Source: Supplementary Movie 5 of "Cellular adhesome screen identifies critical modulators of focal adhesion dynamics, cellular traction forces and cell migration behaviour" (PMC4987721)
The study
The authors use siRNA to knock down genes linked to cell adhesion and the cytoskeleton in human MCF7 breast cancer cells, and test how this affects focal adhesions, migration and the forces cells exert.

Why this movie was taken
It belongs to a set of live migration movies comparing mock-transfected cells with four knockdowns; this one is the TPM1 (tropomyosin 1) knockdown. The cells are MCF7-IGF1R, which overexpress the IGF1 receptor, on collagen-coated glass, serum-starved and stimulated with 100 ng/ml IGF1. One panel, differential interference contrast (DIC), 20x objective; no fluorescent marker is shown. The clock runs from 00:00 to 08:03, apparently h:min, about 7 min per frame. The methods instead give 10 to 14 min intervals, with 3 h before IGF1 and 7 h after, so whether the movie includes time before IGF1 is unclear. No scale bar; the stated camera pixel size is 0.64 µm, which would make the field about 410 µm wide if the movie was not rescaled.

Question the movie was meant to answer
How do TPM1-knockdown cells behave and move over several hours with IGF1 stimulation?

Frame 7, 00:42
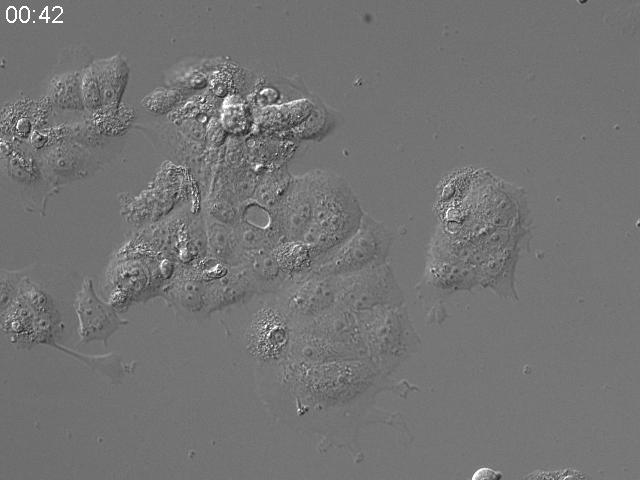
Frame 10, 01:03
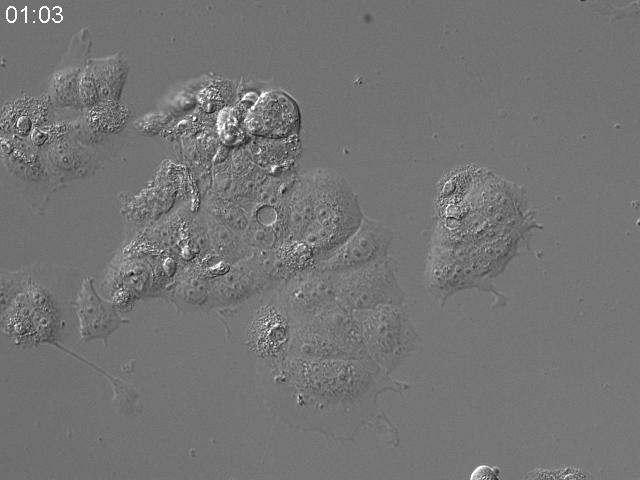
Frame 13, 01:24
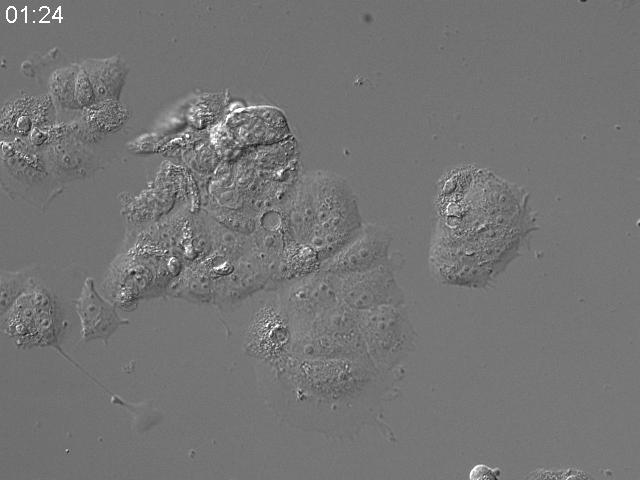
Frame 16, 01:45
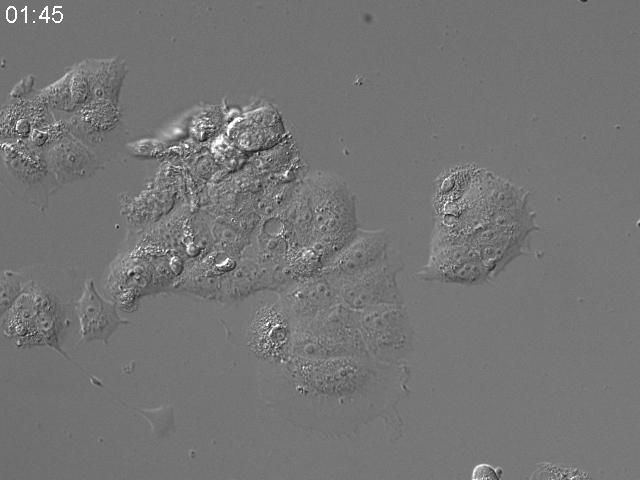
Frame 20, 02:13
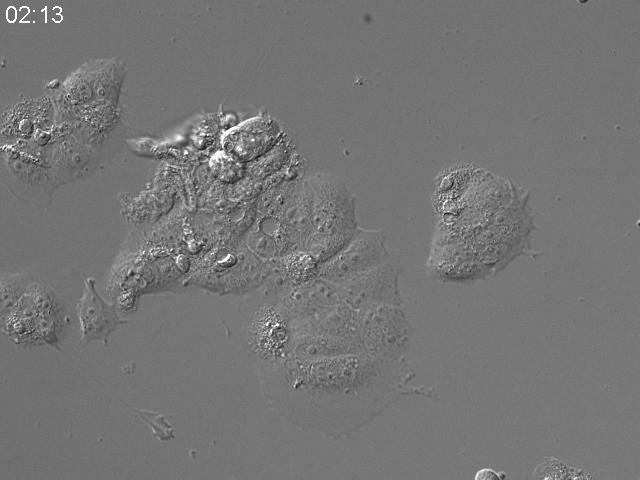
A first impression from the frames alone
A cell repeatedly empties and refills one long process while its body stays anchored, at intervals that look loosely regular and with shrinking reach. Seen: the process thins to a thread or gap near 02:06, 04:12, 05:36 and 07:07, and is continuous with a fan or spindle tip near 03:37, 05:08 and 06:18. The intervals between drainings are about 126, 84 and 91 min. The thread gap is up to about 60 µm in the first cycle and the later processes are shorter. Inference: this resembles a relaxation oscillator, in which the tip grips, tension thins the shaft, cytoplasm drains, grip weakens, the remnant is drawn in and the cell refills it. The body hardly moves, so protrusion is uncoupled from translocation. Four drainings in one cell cannot establish a period, and a similar stranded spindle is reported for the mock movie, so TPM1 dependence is open.

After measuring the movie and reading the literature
Cell arm's tip shuttles along a thin thread
One breast cancer cell that stays put four times sends a flattened tip out along a thinning arm while, in three of the four outings, a lump of the arm clearly runs back to the body; no regular clock is shown, and single strandings of a tip on a thread also occur in control cells.

What this movie cannot show comes first: DIC gives no membrane, actin, volume or force, so an unbroken thread, tension and refilling are untested, and everything below is one process of one cell.

In the TPM1-knockdown movie a lower-left cell whose body centroid moves under 2 um sends a long process over bare collagen. The reader saw it empty and refill four times. The four outings are real: a registered kymograph is a sawtooth with greatest reach near 100, 56, 57 and 50 um at 02:06, 04:05, 05:36 and 06:53, while debris beside it stays fixed.

The shaft does not simply drain. In the first outing a bead runs to the body at 1.1 um/min while the fan still advances at 0.47 um/min. The same opposite movement is seen at frames 33-36 and 47-49, so in 3 of 4 outings; the fourth rests on two frames, and frame 50 interrupts the third. The stranded fan then collapses to a spindle and, in the first cycle, returns on the same axis at 0.56 um/min. A faint line joins spindle and body at frames 18-25, 27-28 and 61-62, but the numerical test is mostly inconclusive and breaks at 26, 37 and 41 are not excluded.

I had first thought that every returning packet meets a new fan on its body side. That is clear in 2 of 4 returns (frames 29, 53), reversed at 41-42, and unclear at 62-63. It is not a rule.

The oscillator reading is weak. Intervals of 119, 91 and 77 min are no more even than spaced random events would be 13% of the time, and reach drops once and then stays level.

Single strandings of a tip on a thread appear in mock, PPP1R12B and RAC2 movies (3 of 4 opened), so that part needs no TPM1 loss. Repeated outings were found in 0 of 4 by eye; the other long process here did not empty.

Figures 4-6, S3 and S4 plot nuclear speed, adhesions and forces, not protrusions. TPM1 knockdown is among the slowest, which fits an anchored body, and its mean force equals mock. The nearest opened paper is on neurite actin waves, whose tips retract to meet an incoming packet and then advance (PMC5741660), at 2-3 um/min. I judge this a new case of a known kind.

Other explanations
1. Tension-driven relaxation oscillator that drains and refills (reader's), about 0.1. For: the shaft is emptiest near greatest reach. Against: lumps move in while the fan is still advancing (3 of 4 outings), no regular period. Tension and grip untested.
2. Growth-cone-like actin waves launched from the body, as in neurites, about 0.12. For: a new fan arises body-side of the returning spindle in 2 of 4 returns (f29, f53). Against: not so at f41-42 and unclear at f62-63; slower than the neuronal 2-3 um/min; no actin label.
3. Severed fragment that crawls back and re-fuses, about 0.12. For: no certain line at f26, f37, f41; loose fragments exist in mock. Against: faint line at f18-25, f27-28 and f61-62, same axis (33-37 degrees, f13-28).
4. Focus, drift or contrast artefact, about 0.01: adjacent debris stays fixed.

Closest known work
Nearest opened: PMC5741660 (passages), actin waves in hippocampal neurites: 2-3 um/min, 2-3 per hour, the tip retracts 15-20 um toward the incoming wave, merges and advances, with no net elongation. Same: cyclic tip advance and retraction with packets on a thin shaft. Differs: neurons, actin label, mainly outward.
PMC5372798 (passages): wave interval depends on proximal neurite width. Differs: neurons on stripes.
PMC7374753 (passages): ruffles at 6.6 um/min along cells on suspended fibres, including HeLa. Differs in geometry and outcome.
Abstract only: PMC6168249 (bidirectional actin blobs, 1 um/min, dendrites), PMC9950420 (retraction-fibre swellings), PMC13538037 (soma oscillator in neurons).
Left as new: only the description of four outings with lumps running the opposite way in one anchored carcinoma cell; no direct match in a limited search.

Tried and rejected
My earlier claim that each returning packet meets a new fan on its body side: rechecked frame by frame, clear in only 2 of 4 and contradicted at f41-42, so narrowed. First tip track was contaminated by the image boundary; redone. Gain-3 view saturated. Thread contrast test inconclusive in most frames. Rhythm against random timing: not supported. TPM1 specificity: a single stranding occurs in mock, so rejected for that; untested for repeated outings. Tests that could not be run: membrane label, photobleaching, laser cutting. Searches for tether shuttling, 1D stick-slip and breast-cancer protrusions gave no direct match.

